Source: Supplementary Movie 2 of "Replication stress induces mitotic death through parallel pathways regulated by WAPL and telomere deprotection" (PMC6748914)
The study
The authors treat cultured human cells with drugs that slow or block DNA replication, follow single cells by long live imaging, and ask how they respond.

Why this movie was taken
To follow cell cycle phase and cell fate together. The cells are HT1080 6TG, a p53-mutant derivative of a human fibrosarcoma line, carrying the FUCCI reporters. Red (mCherry-hCdt1(30/120)) marks G1 nuclei; green (mVenus-hGeminin(1/110)) marks S/G2. Grey is DIC. The clock names these channels mRFP1.2, EGFP and TL DIC. The first frame is labelled "Untreated" (the description says DMSO vehicle) and the last "Aphidicolin (1µM)", a DNA polymerase inhibitor; the two conditions seem to be shown one after the other, probably with the clock restarting. DMSO or drug was added at time 0. Widefield imaging, every 6 min for up to 60 h according to the paper; clock in day:hour, last frame 2:11 (59 h). Scale bar 50 µm. Yellow > symbols mark some events chosen by the authors.

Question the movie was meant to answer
How do cells move through the cell cycle with and without aphidicolin, and what becomes of them?

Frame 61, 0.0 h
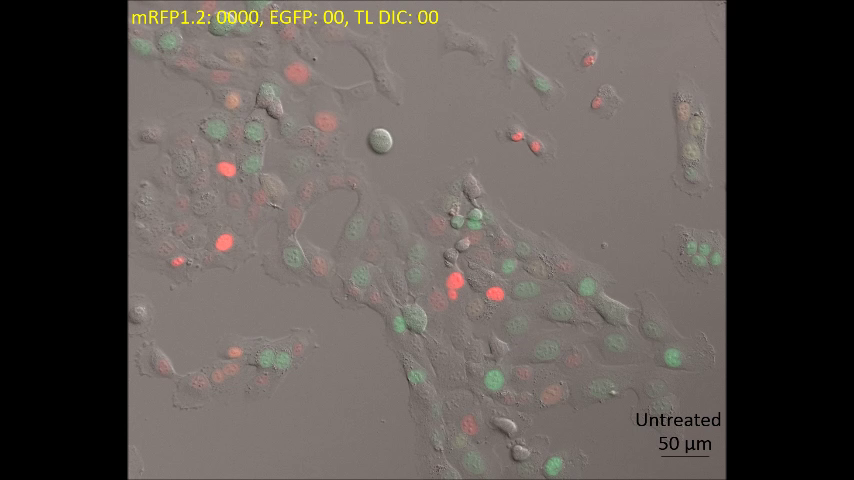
These are HT1080 6TG fibrosarcoma cells, a motile, p53-mutant line growing as loose patches with free edges to spread into. Their FUCCI reporters follow the two degradation programmes that order the cycle. The hCdt1 fragment builds up in G1 and is destroyed by SCF-Skp2 as S phase begins. The geminin fragment accumulates through S and G2 until APC/C destroys it from late mitosis into G1. A normal cycle therefore runs from hCdt1 to a brief overlap, then geminin, then division into two hCdt1-positive daughters. Aphidicolin will later test whether cells with stalled polymerases pause, slip, divide badly or die, with weakened p53 checkpoint control. This vehicle control sets the baseline.

The population is now asynchronous: hCdt1-positive and geminin-positive nuclei lie side by side, and a few carry both, as expected at the G1/S transition. Two rounded cells, one in the central patch and one alone in the open ground, have geminin spread through the body, so both are probably in mitosis with open nuclear envelopes. A few small nuclei hold very strong hCdt1, perhaps from a long G1 or from shrinking, unhealthy cells. Four geminin-positive nuclei crowd together at one free edge and two abut in another small patch. They could be tightly packed sister cells or multinucleate cells, because the cell borders cannot be seen; matching phase fits either, since sisters also start the cycle together.

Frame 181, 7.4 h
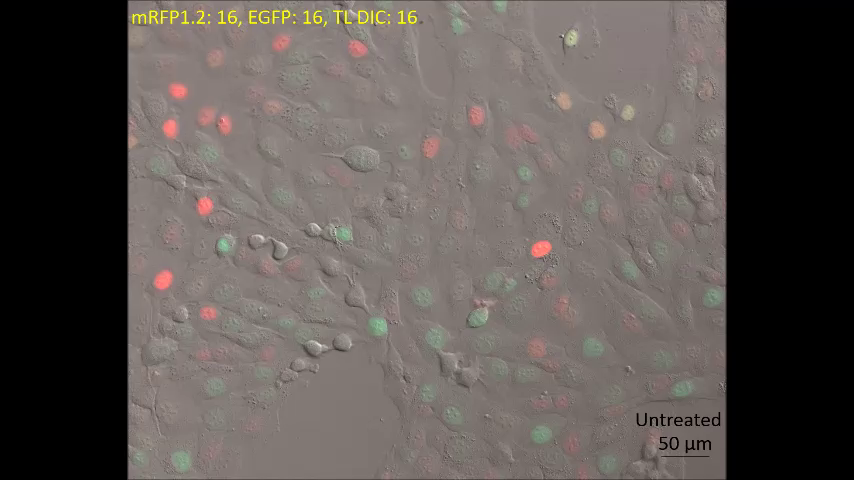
By the clock, 16 h have passed, and the vehicle-treated cells have cycled, divided and spread, closing most of the open ground around the patches. Rounded cells and new neighbouring pairs of nuclei appear throughout, so mitosis is frequent. The cluster of four geminin-positive nuclei proves to be a small colony: three of its members round and split in turn between about 3.5 and 6 h, and the abutting pair also round separately. hCdt1-positive nuclei are especially common around 8 h, then geminin-positive ones become more evident, probably as newly divided cells pass from G1 into S.

Four small, isolated cells show that transition best. Their strong hCdt1 persists for hours, then geminin joins it in one after another from about 9 h, and two are now shifting toward geminin. High hCdt1 there thus reflected a long G1 rather than decline. Their prolonged overlap may mean a large hCdt1 pool takes time to clear.

Baseline death also occurs: in the central patch, hCdt1 spreads from one intensely positive, lobed nucleus into a spindle-shaped body near 10 h. The cell then rounds and leaves only dim fragments by 11.5 h, without gaining visible geminin. Its bright neighbour keeps its hCdt1.

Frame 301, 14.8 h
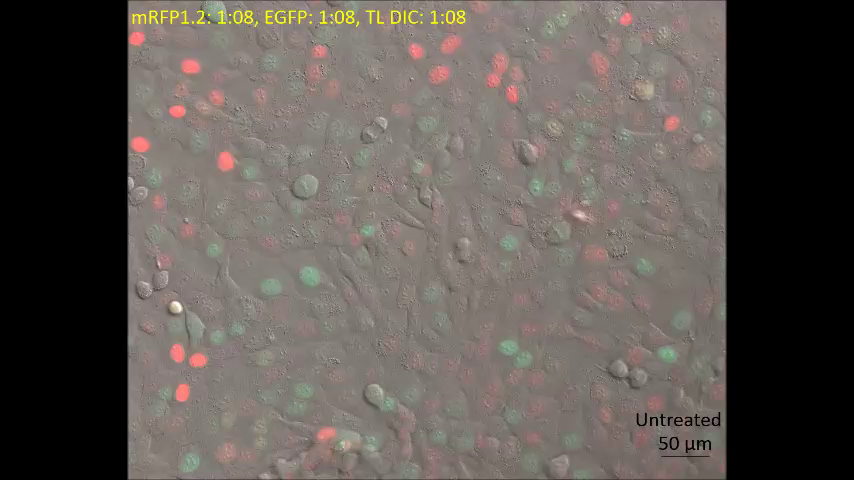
By 32 h on the clock, the vehicle-treated cells have filled the last gaps into an almost continuous layer, yet they keep cycling. Both hCdt1- and geminin-positive nuclei remain common, and rounded cells and paired daughters still appear, so crowding has not stopped division, consistent with weak contact inhibition in a transformed line.

The intensely hCdt1-positive cells take part in this. On the left, two of them lose their nuclear outline between 17 and 19 h, with hCdt1 spreading through the body as the envelope probably opens, and each leaves two small, bright nuclei. Three of those bright cells then drift down together and enlarge until 32 h. No geminin is evident before these divisions, so very strong hCdt1 does not mark G1 in this minority.

Not all of them succeed. The intensely hCdt1-positive cell beside the earlier death stays bright until about 25 h, then spreads its hCdt1 through a misshapen body and shrinks to a dim remnant by 30 h. It died, but its phase cannot be read from hCdt1.

At 32 h one freshly rounded cell of ordinary mitotic size, about 18 µm across, holds geminin throughout its body with chromosomes faintly condensed inside, as expected just before anaphase.

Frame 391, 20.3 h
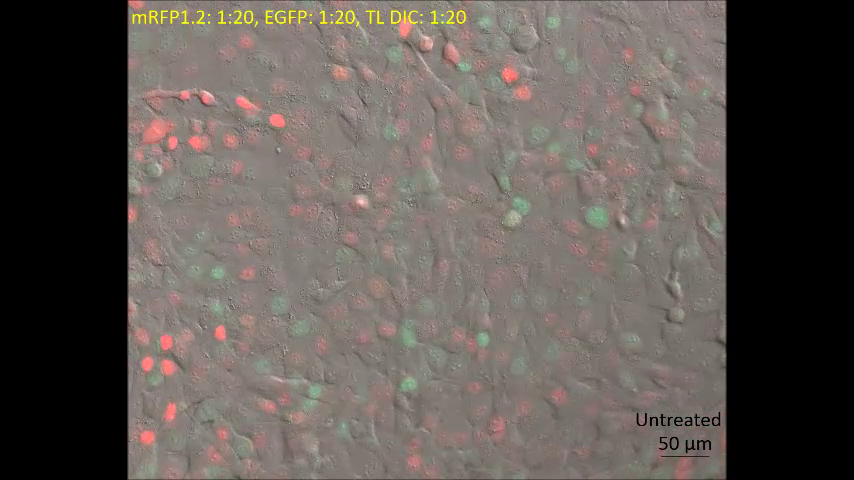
From 32 to 44 h the vehicle-treated cells go through many more divisions, packing the layer with smaller, closer nuclei. The rounded geminin-filled cell splits into two pale bodies within half an hour, so its mitosis was an ordinary two-way one. By 44 h dim hCdt1-positive nuclei outnumber geminin-positive ones and rounded cells are fewer. Many cells are probably in the G1 that follows this run of mitoses, or G1 is lengthening with crowding, so density may slow them more than I suggested.

The strongly hCdt1-positive cells divide again, about 15 to 17 h after their last division. In each, hCdt1 first fills the body as the envelope probably opens, and the cluster of three becomes six smaller bright nuclei by 37 h. Another large bright nucleus near them has become two by 34 h. Near 44 h, two more cells in that group fill with hCdt1; one already shows two nuclei. Their green-channel signal rises only slightly over the cycle and falls in the daughters, so a weak geminin phase may be hidden beneath saturated hCdt1. Their hCdt1 reporter probably escapes or overwhelms degradation, perhaps in a related, overexpressing subclone.

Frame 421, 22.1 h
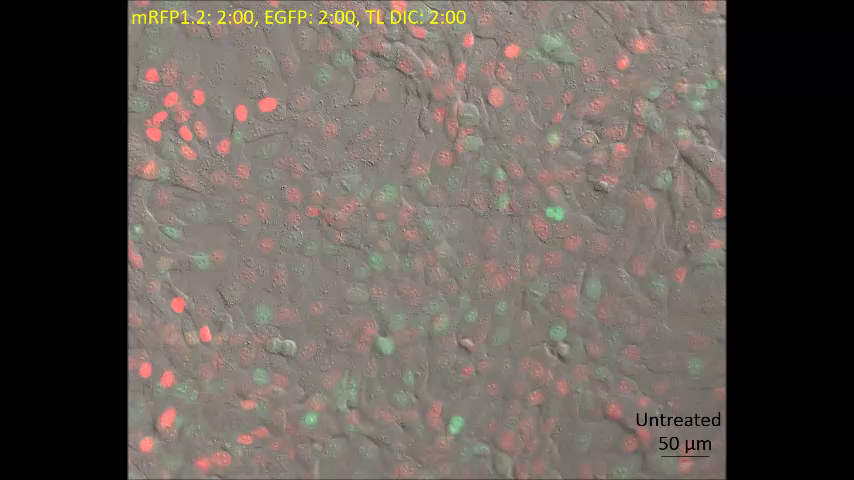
Between 44 and 48 h the vehicle-treated layer keeps dividing while many cells occupy G1. Ordinary hCdt1-positive nuclei are numerous and many look brighter, as expected when post-mitotic cells rebuild the reporter. Geminin-positive nuclei persist, so crowding has probably lengthened G1 without stopping S-phase entry. In the lower part of the layer, a rounded geminin-positive cell becomes two touching daughters within an hour, still carrying faint geminin. This fits APC/C clearing the reporter late in mitosis.

The hCdt1-filled cell in the bright group is soon replaced by discrete nuclei, apparently two daughters, supporting the mitosis I inferred: hCdt1 disperses when the envelope opens and is re-imported afterward. That group grows to about eleven bright nuclei, while six others nearby persist without dividing or gaining obvious geminin. Their hCdt1 alone therefore remains a poor guide to phase.

One bilobed nucleus keeps strong geminin throughout, perhaps a polyploid or paired nucleus in prolonged S/G2.

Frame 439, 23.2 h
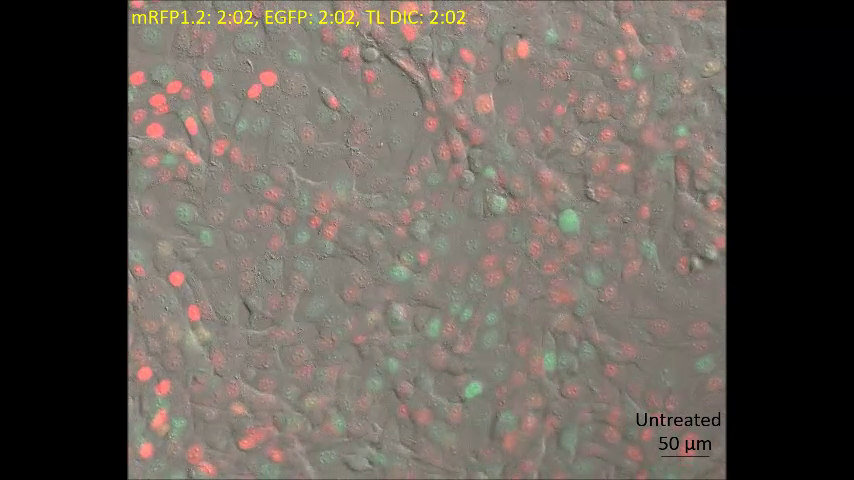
By 50 h the vehicle-treated layer is still cycling, but its crowded cells are now also pulling on one another. In the upper part of the layer a thinly covered clearing opens within about half an hour and then persists. Cells along its edge gather into an aligned cord, probably because actomyosin tension has outstripped their grip on the dish or on cells beneath. Within the clearing, small rounded hCdt1-positive cells flatten, and one becomes spindle-shaped, as expected of G1 fibrosarcoma cells respreading.

The bilobed geminin-positive nucleus keeps its lobes until the last half hour, when one larger, smoother geminin-filled body replaces them. The cell has probably entered mitosis, its geminin spreading as the envelope opens, so the earlier long signal was S/G2 rather than arrest. Lobes or paired nuclei entering together would share one mitotic CDK signal, but this cell has not yet divided.

The strongly hCdt1-positive groups largely persist, adding no clear division.

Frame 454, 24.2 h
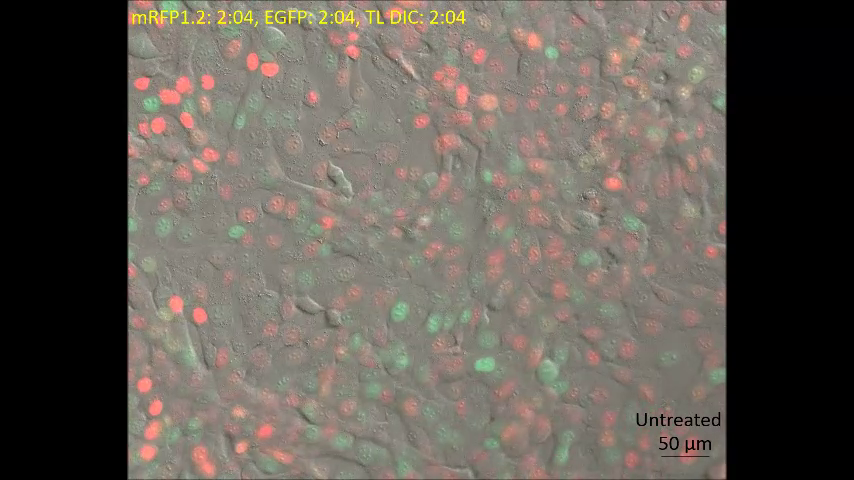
The vehicle-treated layer is still completing mitoses at 52 h, so crowding has not blocked the cycle after S phase. In the left-hand part of the layer, a spread cell with a long process pulls in and rounds up with faint geminin throughout its body, as expected once the nuclear envelope opens. It becomes two pale, joined lobes within about an hour. Its geminin fades as it divides, fitting APC/C-driven destruction. A rounded cell beside the bright hCdt1 group splits similarly, and another farther down leaves two small linked cells.

The large geminin-filled cell elongates near 50.7 h and has lost almost all its signal by 50.9 h. Elongation followed at once by geminin loss is what anaphase and APC/C activation would produce, so this was probably a mitosis of about an hour. I cannot identify its daughters in the crowd.

The cord beside the clearing breaks into separate cell groups, suggesting tension has partly relaxed. Strongly hCdt1-positive cells move and rearrange without a clear division.

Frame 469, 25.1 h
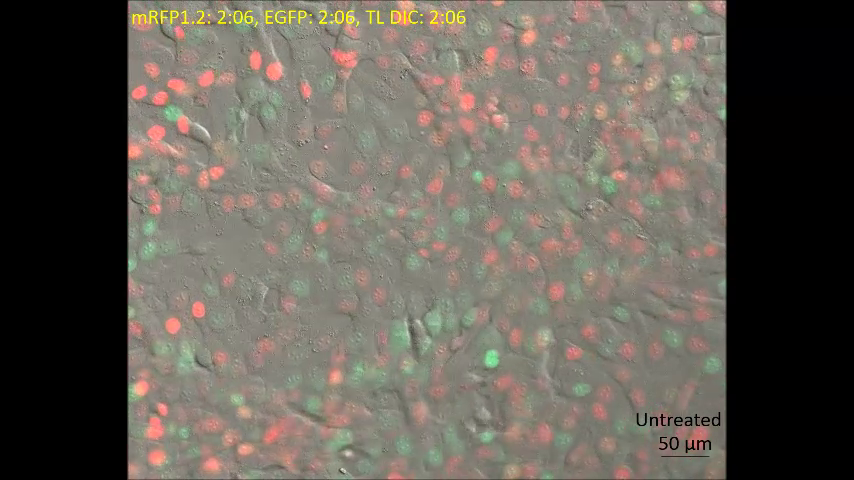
The vehicle-treated layer keeps dividing at 54 h. Beside the left-hand clearing, one mitosis shows the geminin programme clearly: geminin first fills a nucleus, then spreads through the cell as it rounds within about 20 minutes, so the envelope has probably opened. It largely vanishes as the cell gives way to pale, flattening cells, too fast for dilution alone and consistent with APC/C-driven destruction. Just below, a pale rounded cell splits into two within about an hour. The earlier pale lobed pair flattens too, as daughters do when they rebuild adhesions.

In the upper central crowd, a strongly hCdt1-positive nucleus disperses near 53 h and the cell rounds with the reporter throughout its body, as in the hCdt1-bright mitoses seen before. About an hour later it has several surface lobes and its hCdt1 is gathering into two masses. A blebbing division is therefore more likely than apoptosis, although the daughters are not yet settled.

One compact, two-lobed nucleus or touching pair retains intense geminin, suggesting continued S/G2. The strongly hCdt1-positive groups on the left mainly shift position, without a clear division.

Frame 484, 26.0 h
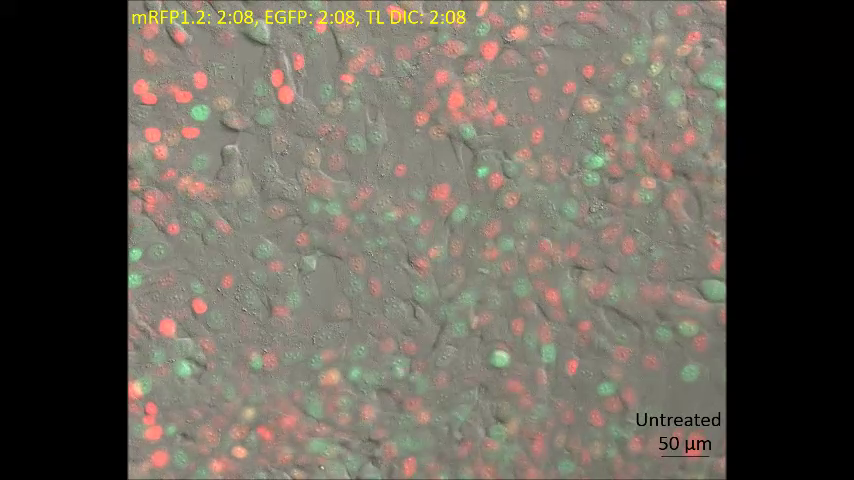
The vehicle-treated layer is still completing mitoses at 56 h. Beside the left-hand clearing, a cell rounds up with faint geminin throughout its body and a thin bar across its middle, probably chromosomes aligned on a metaphase plate. About 20 minutes later two pale bodies lie in its place, probably daughters, consistent with the spindle checkpoint being satisfied and APC/C then clearing securin, cyclin B and geminin. Lower in the layer, another geminin-positive cell rounds, gives two pale cells and flattens out of view.

Next to that division, the two-lobed, intensely geminin-positive nucleus becomes one round body filled with geminin. The cell has probably gone from G2 into mitosis but has not divided for more than an hour, so a slow, perhaps polyploid mitosis is possible.

In the left-hand bright group, a geminin-positive nucleus and a strongly hCdt1-positive one briefly overlap, then separate; this is crossing cells, not a G1/S transition. In the upper crowd, two compact hCdt1-positive nuclei now sit side by side where the lobed cell was, without fragments, so that cell probably divided and its daughters re-imported the reporter.

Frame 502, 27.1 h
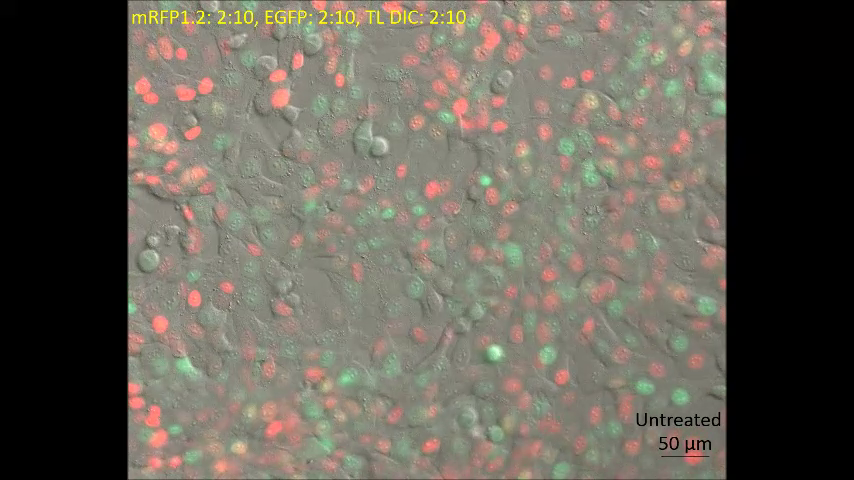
The vehicle-treated layer is still dividing at 58 h, and the left-hand bright group now shows one nearly complete mitosis. The geminin-positive nucleus that crossed a strongly hCdt1-positive neighbour keeps geminin in its nucleus, then spreads it through a larger area as the envelope probably opens. The cell rounds, with a faint bar suggesting a metaphase plate, and roughly half an hour later gives way to two smaller bodies. Their geminin soon fades, fitting APC/C-driven loss, while the neighbouring hCdt1 stays bright, confirming that the two signals belonged to separate cells. Beside the left-hand clearing, another pale cell rounds and ends as two small bodies.

In the upper crowd an hCdt1-positive nucleus faintly tinged with geminin gives way to a rounded cell near 57.5 h, and two hCdt1-positive nuclei lie there about an hour later. High hCdt1 thus again accompanies division.

The intensely geminin-positive round cell lower in the layer contrasts with these. It stays round, bright and undivided for over two hours more. Sustained geminin argues against normal APC/C activation, so prolonged mitosis, perhaps in a polyploid cell, remains likely, though a rounded, dying cell is possible.

At the left edge, a faintly geminin-positive cell rounds beside small bleb-like bodies; its outcome is unclear.

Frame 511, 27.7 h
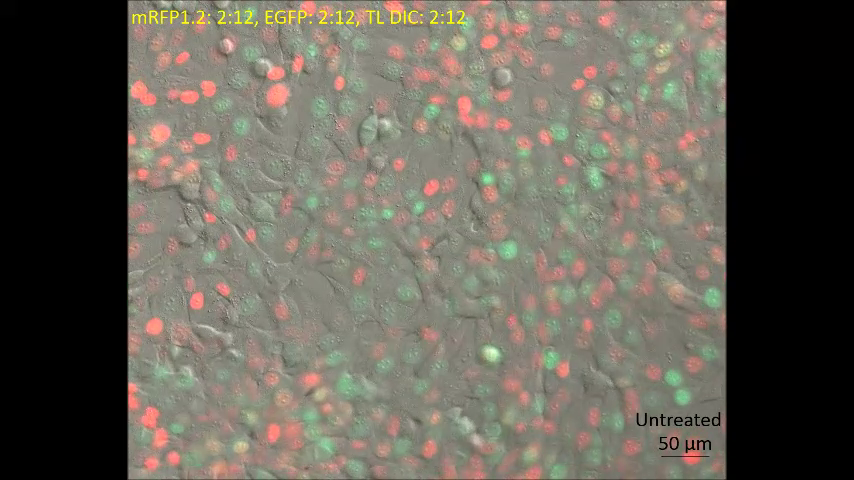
By 60 h on the clock, the vehicle-treated layer is pulling itself apart locally while still cycling. Beside the left-hand clearing, small bodies and edge cells draw into a short cord that shortens toward the bright hCdt1 group, and neighbours stretch into thin, aligned processes pointing away from it. Actomyosin tension has probably exceeded adhesion again, as in the earlier clearing. Flat hCdt1-positive cells stay spread in the exposed area, suggesting that the contracting cells partly lay above them.

The faintly geminin-positive round cell there is replaced by smaller bodies within about 25 minutes. It may have divided, but retraction prevents me from following daughters.

The intensely geminin-positive round cell is still undivided, roughly five hours after rounding, and late in the interval its pure geminin signal becomes paler and more mixed. This now favours failing mitosis or early death, since dying cells often autofluoresce; returning hCdt1 after slippage is less certain. The strongly hCdt1-positive cells show no clear division.

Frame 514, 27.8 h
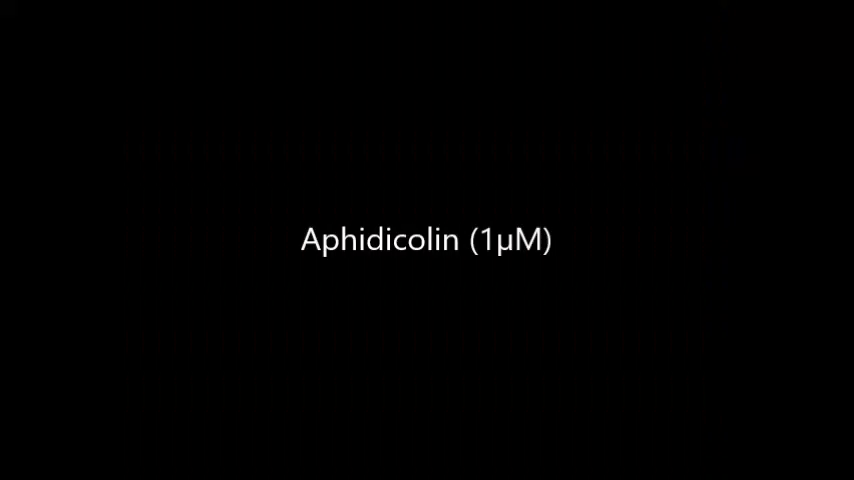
No cells are visible now: the vehicle control has ended and a title card introduces a separate population in 1 µM aphidicolin. The control layer was still cycling at its last view, with hCdt1- and geminin-positive nuclei intermixed. The fate of its long-rounded, geminin-filled cell stays unknown, so control mitosis was frequent but not flawless.

Aphidicolin inhibits polymerases α, δ and ε. In other cells, helicases then run ahead of the stalled polymerases and expose single-stranded DNA, and ATR–Chk1 restrains CDK1 and blocks mitosis without needing p53. G1 cells should still enter S, because this hCdt1 fragment is cleared through CDK and SCF-Skp2 rather than by active forks. I therefore expect geminin-positive nuclei to accumulate and enlarge, with early divisions limited mostly to cells already in G2. FUCCI cannot separate S from G2, so late mitoses, geminin loss without division, or death will be the informative outcomes.

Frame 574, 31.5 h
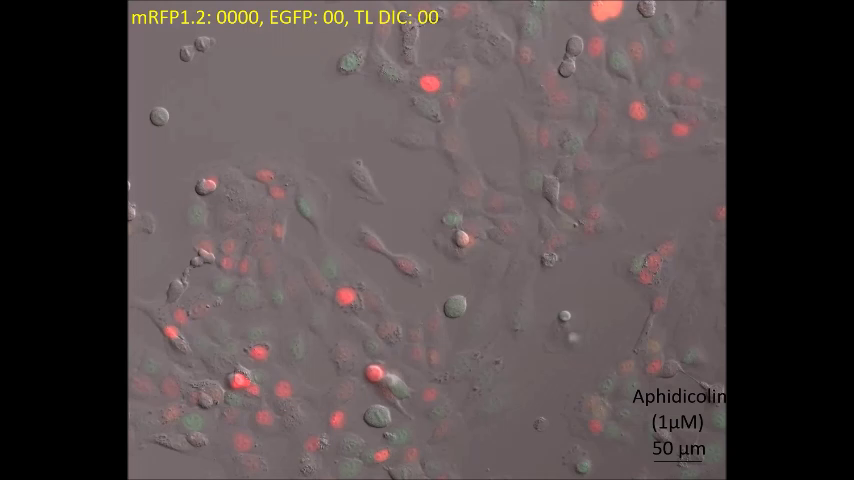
The aphidicolin population starts, with the clock reset to zero, as an asynchronous culture much like the control's start. It has patches with open ground, and hCdt1-positive and geminin-positive nuclei are intermixed, with a few carrying both. This is a baseline before the block can show, because stalled forks change the reporters only as cells try to enter or finish S phase.

Some cells have probably already passed the step the drug targets. Two large rounded cells, one isolated near the centre and one lower down, carry geminin through the whole cell body, so both are probably in mitosis and should still divide. Two touching round cells in the upper patch show little geminin, as expected after APC/C activation near cytokinesis. Two hCdt1-positive cells joined by a thin process may be recent sisters.

Strongly hCdt1-positive nuclei occur here too, so that reporter-bright minority belongs to the line and is not a drug effect. Their hCdt1 will again be a poor guide to phase. G1 cells provide the clearest test of S-phase arrest.

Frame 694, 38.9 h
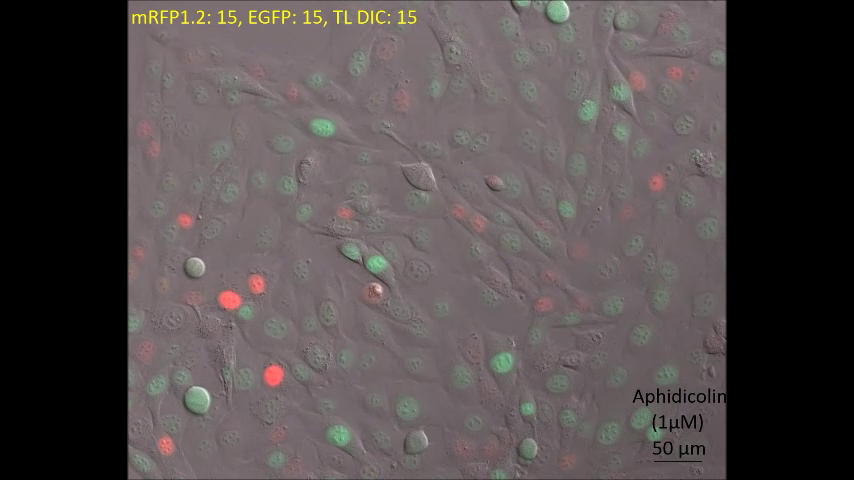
Over 15 h by the clock, the aphidicolin-treated cells leave G1 and collect in a geminin-positive state. hCdt1-positive nuclei are prominent from about 2 to 7 h, partly following early divisions, then give way to geminin by 10–15 h. S-phase entry therefore still occurs, as expected if SCF-Skp2 clears hCdt1 even where forks are slow. The control made a similar early shift, but here geminin dominates more strongly, consistent with prolonged S/G2. The cells also spread across most of the gaps, so motility persists.

Mitosis is not blocked, and early divisions finish quickly. The two geminin-filled round cells present at the start split within the first hour. Others round and become paired pale bodies by 8.5 h and at 10–11 h, about an hour after rounding, as if S phase was nearly done before treatment. Later mitoses are slower. One cell has stayed round with geminin throughout since 13 h, and another keeps a bar-like metaphase plate at 15 h. They may have entered with more DNA left unreplicated.

Death also occurs outside this route: a small round hCdt1-positive cell near the centre fragments between about 10 and 12 h. Several strongly hCdt1-positive nuclei persist.

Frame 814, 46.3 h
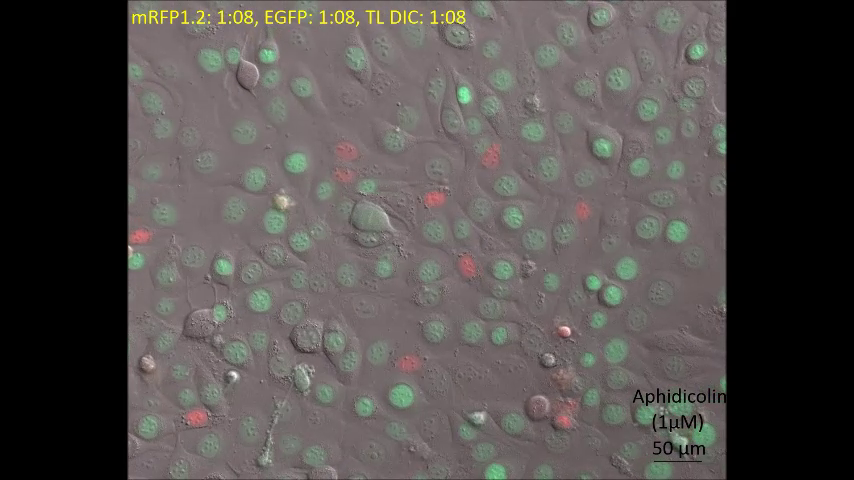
Between 15 and 32 h by the clock, most aphidicolin-treated cells settle into a geminin-positive state, and few G1 nuclei remain. Geminin brightens, and its nuclei enlarge from about 210 to 310 µm², against about 175 µm² in the control at 32 h. Cells probably keep growing and making proteins while replication crawls, with ATR–Chk1 restraining CDK1.

The first marked event is a death in apparent mitosis. The cell at left that rounded near 13 h stays smooth and filled with geminin for almost five hours, then bursts into granular fragments at about 18 h without dividing. Other mitoses still succeed. A plate-bearing cell at lower left divides at 16 h, and its progeny regain hCdt1 within about two hours. An upper cell holds a plate from 25 h and becomes two pale cells near 27 h. Prolonged geminin therefore does not commit every cell to fail.

The intensely hCdt1-positive cells at lower left lose that signal in turn, the last by 29 h, some passing through hCdt1–geminin overlap, so they do enter S phase. Another geminin-filled cell rounds near 25 h, compacts by 29 h and breaks up soon after. hCdt1-positive cells also shrink or fragment, so death is not confined to one phase.

